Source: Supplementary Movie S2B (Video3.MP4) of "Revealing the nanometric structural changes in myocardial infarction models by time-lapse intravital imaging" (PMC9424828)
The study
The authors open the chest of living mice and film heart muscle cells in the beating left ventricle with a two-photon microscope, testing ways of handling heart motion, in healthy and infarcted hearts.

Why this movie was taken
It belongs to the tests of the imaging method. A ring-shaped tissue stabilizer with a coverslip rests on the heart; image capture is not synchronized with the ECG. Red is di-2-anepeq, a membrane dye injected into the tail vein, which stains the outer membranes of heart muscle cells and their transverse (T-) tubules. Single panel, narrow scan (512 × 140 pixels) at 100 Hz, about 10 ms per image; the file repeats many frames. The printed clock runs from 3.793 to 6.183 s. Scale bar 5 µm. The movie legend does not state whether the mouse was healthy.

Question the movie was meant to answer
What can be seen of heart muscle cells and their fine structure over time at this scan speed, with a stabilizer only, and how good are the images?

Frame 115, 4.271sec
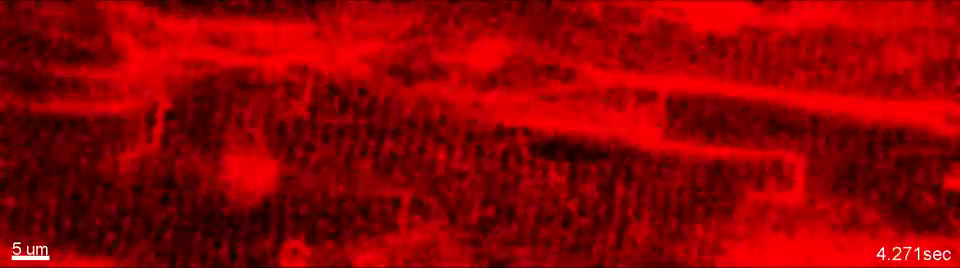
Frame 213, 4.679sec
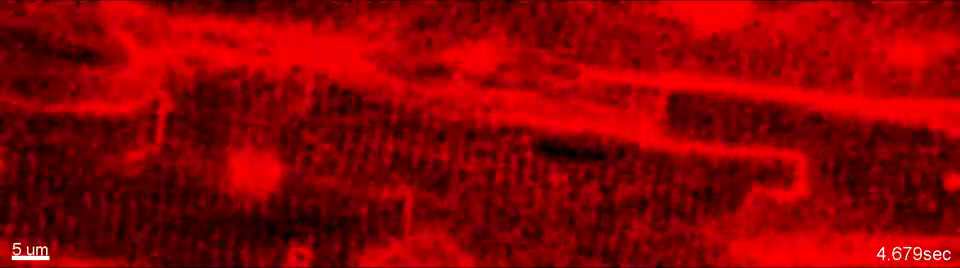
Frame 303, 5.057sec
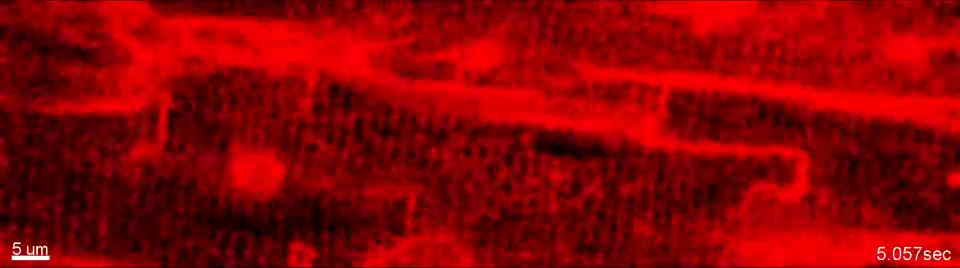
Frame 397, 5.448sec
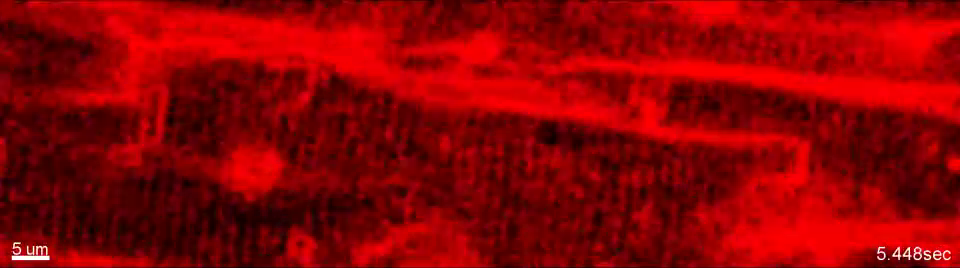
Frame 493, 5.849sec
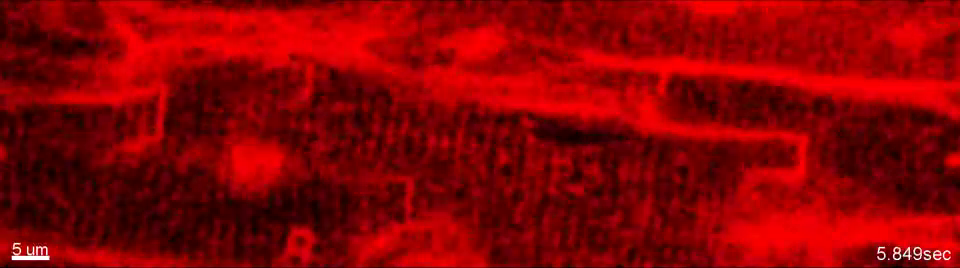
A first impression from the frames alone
The myocytes alternate between long and short states at about 0.19 s steps, giving a 0.38 s cycle locked to about four depth swings. Seen: the wall lengthens the cells near 4.02, 4.40, 4.79, 5.16, 5.54 and 5.92 s. About midway between stretches the body comes closer to the step. In the kymograph the border makes its largest excursions about 0.38 s apart, near 4.18, 4.56, 4.94, 5.32, 5.70 and 6.09 s, with the opposite disturbance between them. Depth swings recur about every 95 ms. Inference: if the heart beats every 0.19 s, alternate beats load this layer differently, as in mechanical alternans or a ventilator locked 2:1 to the heart. If it beats every 0.38 s, one slow beat contains a stretch, a shortening and four depth swings. No visible phase slip over six cycles argues against an unrelated ventilator, though 2.4 s is short.

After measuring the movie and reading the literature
Heart muscle repeats one movement every 0.38 seconds
In one 2.4-second film of a living mouse heart, muscle cells repeat the same complex movement six times, every 0.38 s, alongside a separate rhythm of about two per second that may be the ventilator; without an ECG, the film cannot tell one slow heartbeat from paired unequal beats.

The tests that would settle the cause - ECG, airway pressure, a ventilator pause - cannot be run on this film, so what follows is firm on timing and tentative on mechanism.

The first reader saw heart muscle cells alternate between long and short states in a 0.38 s cycle. The cycle is real. With repeated frames removed, a stained body jerks left six times, 0.37-0.39 s apart, and peaks right about 0.15 s after each jerk, 6 of 6. The whole image resembles itself best after 0.376 s. T-tubule spacing in the lower-right region lengthens at 6 of 6 jerks and shortens at 6 of 6 right peaks, though the fits are poorest in those frames and had no null test. The states are not evenly spaced: gaps are about 0.15 and 0.23 s. Some very large stretches are tracking failures; the usable change is about 7-8%.

A second rhythm near 2.0 Hz appears in 5 of 5 signals tested, removing 33-74% of the remaining variance against at most 16-29% in surrogates; two of eight image or landmark signals in an earlier scan did not choose it. The supplement's 120 breaths/min is 2 Hz, and the motion is largest in depth and y, as ventilator motion is in PMC6079295. I infer a ventilator that is not locked to the 0.38 s cycle. Against this, movies S1 and S2A show slow rhythms of 1.19 and 0.93 Hz instead, and S1 has its own unexplained 2.60 Hz peak.

One slow beat of 158/min fits the unlike half-cycles of in-plane motion (half-shift correlation -0.13) and the uneven gaps; I give it 0.52. Several measurements oppose it. Depth repeats almost identically every 0.19 s (correlation 0.96), and a 5.25 Hz comb explains depth as well as a 2.63 Hz one. Mid-region spacing peaks at 5.28 Hz. The rate is slow for this paper. Beats at 315/min with bigeminy, block or alternans get 0.33. The 95 ms depth swings are probably not heartbeats, because spacing changes by under 2% at that rate.

The paper reports none of this. Fig. 2A looks like this field; Fig. 2B shows cycles of about 0.15 s from an unstated movie and would contradict my reading if it came from this one. No other movie opened repeats the pattern (0 of 5, two untestable). The claim therefore covers one field in one film: a six-fold repeating 0.38 s movement and a separate 2 Hz component.

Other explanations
Alternans, bigeminy or 2:1 AV block at about 315/min (0.33): FOR, the depth and mid-region results above and a usual heart rate. AGAINST, body x half-cycles do not match, spacing is uneven 6 of 6, and the lower-right region lengthens in one event and shortens in the other, 6 of 6. Uneven spacing speaks against pure alternans, less against bigeminy or AV block.
Ventilator or other non-cardiac drive at 2.63 Hz (0.08): FOR, S1, whose heart peak is 7.04 Hz, also has an unexplained 2.60 Hz peak (0.32 of maximum). AGAINST, the separate 2.0 Hz component and sharp harmonics in body x.
Heart at 10.5 Hz, 630/min (0.04): FOR, near-sinusoidal depth swing. AGAINST, spacing amplitude at 10.5 Hz is 0.012 and 0.017 um (about 1.2-1.8% peak to peak) against the paper's ~15%; it also needs a four-beat supercycle.
Display or tracking artefact (0.01): repeats removed; image components, landmarks and striations share the period. Plane changes and tilt could inflate stretch.
Something else (0.02).

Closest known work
PMC6079295 (opened), nearest: ventilated beating mouse heart under a window stabiliser, heart about 5 Hz, breathing about 2 Hz; cardiac displacement mainly in-plane (about 32 um), respiratory mainly out-of-plane (9.5 um); ventilator rate chosen to avoid heart-rate harmonics. Same: two separable motions with the same directions. Differs: ECG and airway pressure recorded. Left as new: only the timing and waveform of the 0.38 s cycle in this one film.
PMC9424828 (source, opened): same movie, rhythm not analysed.
PMC6207786, PMC4428079 (search only): heart and breathing motion in imaging.
PMC11522733, PMC2778180 (search only): human pulsus alternans.

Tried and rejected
Even 0.19 s alternation: unequal intervals, 6 of 6. Ventilator at 2.63 Hz: made unlikely, not excluded. Upper-right spacing: too noisy. Body-to-small-step peaks: mis-matches, not used. Video11 shifts: no motion. S1 half-rate search: no peak near 3.5 Hz. S2A as support for a slow beat: downgraded, about 4 of 11 expected jerks missing. Search for mouse AV block or bigeminy: nothing relevant.

